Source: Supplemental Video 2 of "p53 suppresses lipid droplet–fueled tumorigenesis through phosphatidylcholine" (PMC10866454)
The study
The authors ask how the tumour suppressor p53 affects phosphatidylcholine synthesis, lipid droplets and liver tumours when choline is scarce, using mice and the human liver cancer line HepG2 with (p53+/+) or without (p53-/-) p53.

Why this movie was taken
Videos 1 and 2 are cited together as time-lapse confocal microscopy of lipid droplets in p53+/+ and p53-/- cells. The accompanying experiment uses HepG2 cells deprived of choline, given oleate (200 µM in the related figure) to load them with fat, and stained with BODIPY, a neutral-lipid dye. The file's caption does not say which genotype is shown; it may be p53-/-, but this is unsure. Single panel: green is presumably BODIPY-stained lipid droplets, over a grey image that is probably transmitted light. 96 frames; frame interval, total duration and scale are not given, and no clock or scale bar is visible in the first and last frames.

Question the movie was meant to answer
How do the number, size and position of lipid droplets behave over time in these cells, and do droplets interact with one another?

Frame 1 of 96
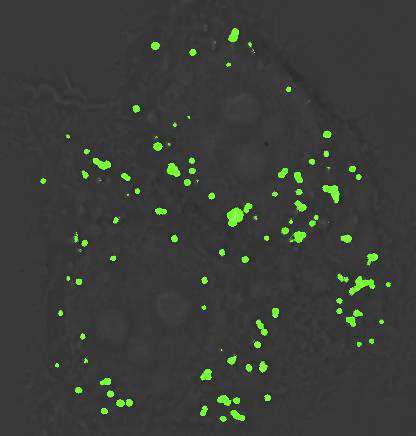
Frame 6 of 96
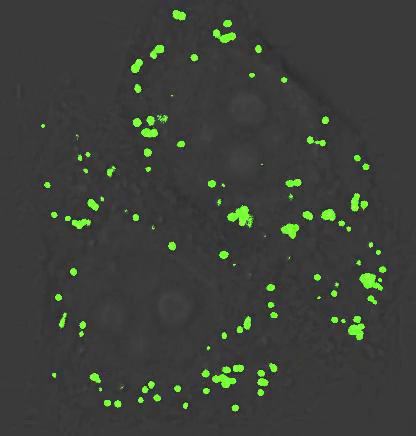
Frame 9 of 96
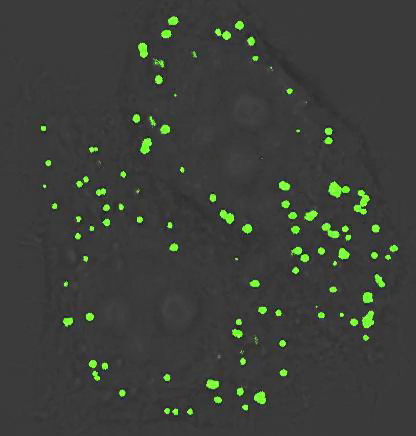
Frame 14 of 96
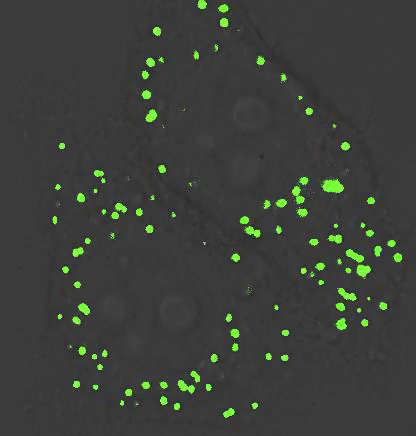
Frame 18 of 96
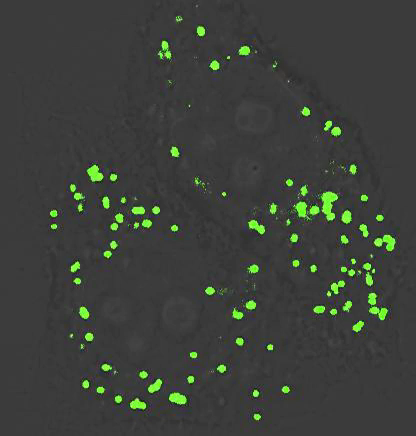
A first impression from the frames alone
Droplets pass from a mobile state to a nearly fixed one in both cells, and the slowing starts before the cytoplasm looks granular. Seen: up to about frame 35 most droplets cannot be followed between frames, while after about 65 almost all large ones hold their places. My earlier measure of bodies staying within about one droplet radius rose from about 20% early to 40% at 32-42, 70% at 53-65 and 80% later. The pale granular texture is clear only from about 63-66, so it follows most of the slowing and is unlikely to be its visible cause. Inference: both cells slow together, which suggests a shared cause such as loss of motor transport, falling ATP, light stress, a stiffer or more crowded cytoplasm, or more droplet tethering. Less mobile droplets would meet fewer new partners but keep old contacts longer, so longer contacts late in the movie need not mean stickier surfaces. A changed frame interval would mimic all of this.

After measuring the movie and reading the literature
Fat droplets slow down in both paired movies
In two of two movies of liver-cancer cells taking up fat, one of them of cells that still have p53, fat droplets go from moving freely between frames to nearly holding their places; the cause, and the true speed in minutes, are unknown.

What could not be tested comes first. There is no low-light, no-oleate, choline-replete or microtubule control and no timestamp, so the cause of the slowing is open. The only external clock, Figure 4A, is inconsistent with a constant frame interval in Video 1.

What is seen is clear. In the main movie the share of droplets with a droplet centre within 3 pixels one frame later rises from 0.13 to 0.65-0.80, with chance below 0.05. Both of its two cells slow alike, and droplets of equal size slow too, though the smallest less. The rise is a ramp over about frames 27-73, and late droplets still drift. Stage drift, about a pixel per frame early, is too small to explain 8.7-pixel steps.

Video 1, the only other movie, is the p53+/+ row of Figure 4A. Measured as a pooled field, it rises from 0.48 to 0.87. Slowing in 2 of 2 movies means that p53 loss is not required. The claim that slowing precedes granularity holds in 1 of 2 movies and cannot assign cause.

The clock rival is serious. Panels labelled 0, 30, 80 and 120 min match Video 1 frames 1, 5, about 59 and about 71. Spacing changed, frames were removed, or labels are wrong. Nuclear displacement also falls, about threefold in the main movie and irregularly in Video 1. Against the rival, the interval would have to shorten smoothly about 20-fold in the main movie and 12-fold in Video 1, and no break appears at frame 5, where the labels imply an 8-fold change. Taken literally, the labels still leave late Video 1 droplets more static at about 7-13 minutes (0.79-0.85) than in frames 1-4 at 7.5 minutes (0.48), though that early value is only four frame pairs and the late interval is extrapolated. I put real slowing at 0.65. Figure 4A does not clock Video 2.

The cause is inference. Droplets are known to be relatively static while fatty acid is present and more mobile after unloading, and oleate slightly reduces displacement in astrocytes. Light or dye stress is equally open. Texture evidence is weak, since background correlation rises outside the cells too.

The passages and figure I read report coalescence and size, not mobility. What remains new is modest: progressive slowing within one recording, in HepG2 cells with or without p53. The practical point is a caution that encounter frequency may fall during these recordings, so coalescence comparisons need motion and time controls.

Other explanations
1. Changed frame interval or removed frames, 0.25 as main cause. FOR: Fig 4A panels fall on Video 1 frames 1, 5, 59, 71; main-movie nuclear displacement falls about threefold, which for diffusive motion could mean about tenfold in time, near the 12-fold Video 1 needs. AGAINST: smooth ramp, no break at frame 5, 20-fold needed in the main movie. The labels may be wrong instead. Video 2 has no clock.
2. Larger or clustered droplets move less, 0.05 as main cause. FOR: median area 33 to about 57 px, count 81 to 37. AGAINST: size-matched droplets slow.
3. Focus or thresholded display losing the mobile droplets, 0.05. FOR: main-movie count falls; Video 1 count also falls late, 79 to 48. AGAINST: Video 1 slows most while its count rises, 48 to 79.
4. p53 loss as the required cause: rejected by 1 of 1 comparison movie. Choline lack in both movies is not excluded.
5. Granular cytoplasm causing it: order differs between the 2 movies, so uninformative.
6. Chance matching: rejected, 0.01-0.04. Stage drift: too small, about 1 px per frame.

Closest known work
Nearest: PMC4446796 (opened at keywords). Droplets are relatively static while fatty acid is present (about 5% fast movers per min) and 3-4 times more are mobile after unloading; dispersion needs microtubules. Same: static droplets under fatty acid. Left as new: only the progressive slowing within a single recording, in HepG2 cells with and without p53, cause untested.
PMC8122965 (opened at keywords): oleate 16 h in astrocytes, small drop in displacement, speed unchanged. Endpoint, smaller.
PMC12727127 (opened at keywords): enlarged droplets in senescent microglia move slower. Different cause.
PMC8718804 (opened at keywords): blue light alters whole-cell motility in PC3 cells, not organelles.
PMC4895713 (abstract only): droplet diffusion in a fungus needs ATP. PMC10120019 (abstract only): oleate droplets mechanically stress hepatocytes.

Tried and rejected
Jitter chance control, duplicates, jumps; size matching and main-movie cell split; step v ramp, lag and radius scans. Texture correlation as proof of general slowing was dropped because it rises outside cells too. Nuclear displacement as a clock: not decisive, irregular in Video 1. Fig 4A as clock: worked for Video 1 and exposed inconsistent labels, failed for Video 2. A coarse match had put the 120-min panel at frame 80, the finer one at 71. Panel points were digitised by eye. A check returned nothing; rerun as a check. Corrected since the first draft: the slowing was split by cell only in the main movie, and the literal-label comparison now uses only frames 1-4.

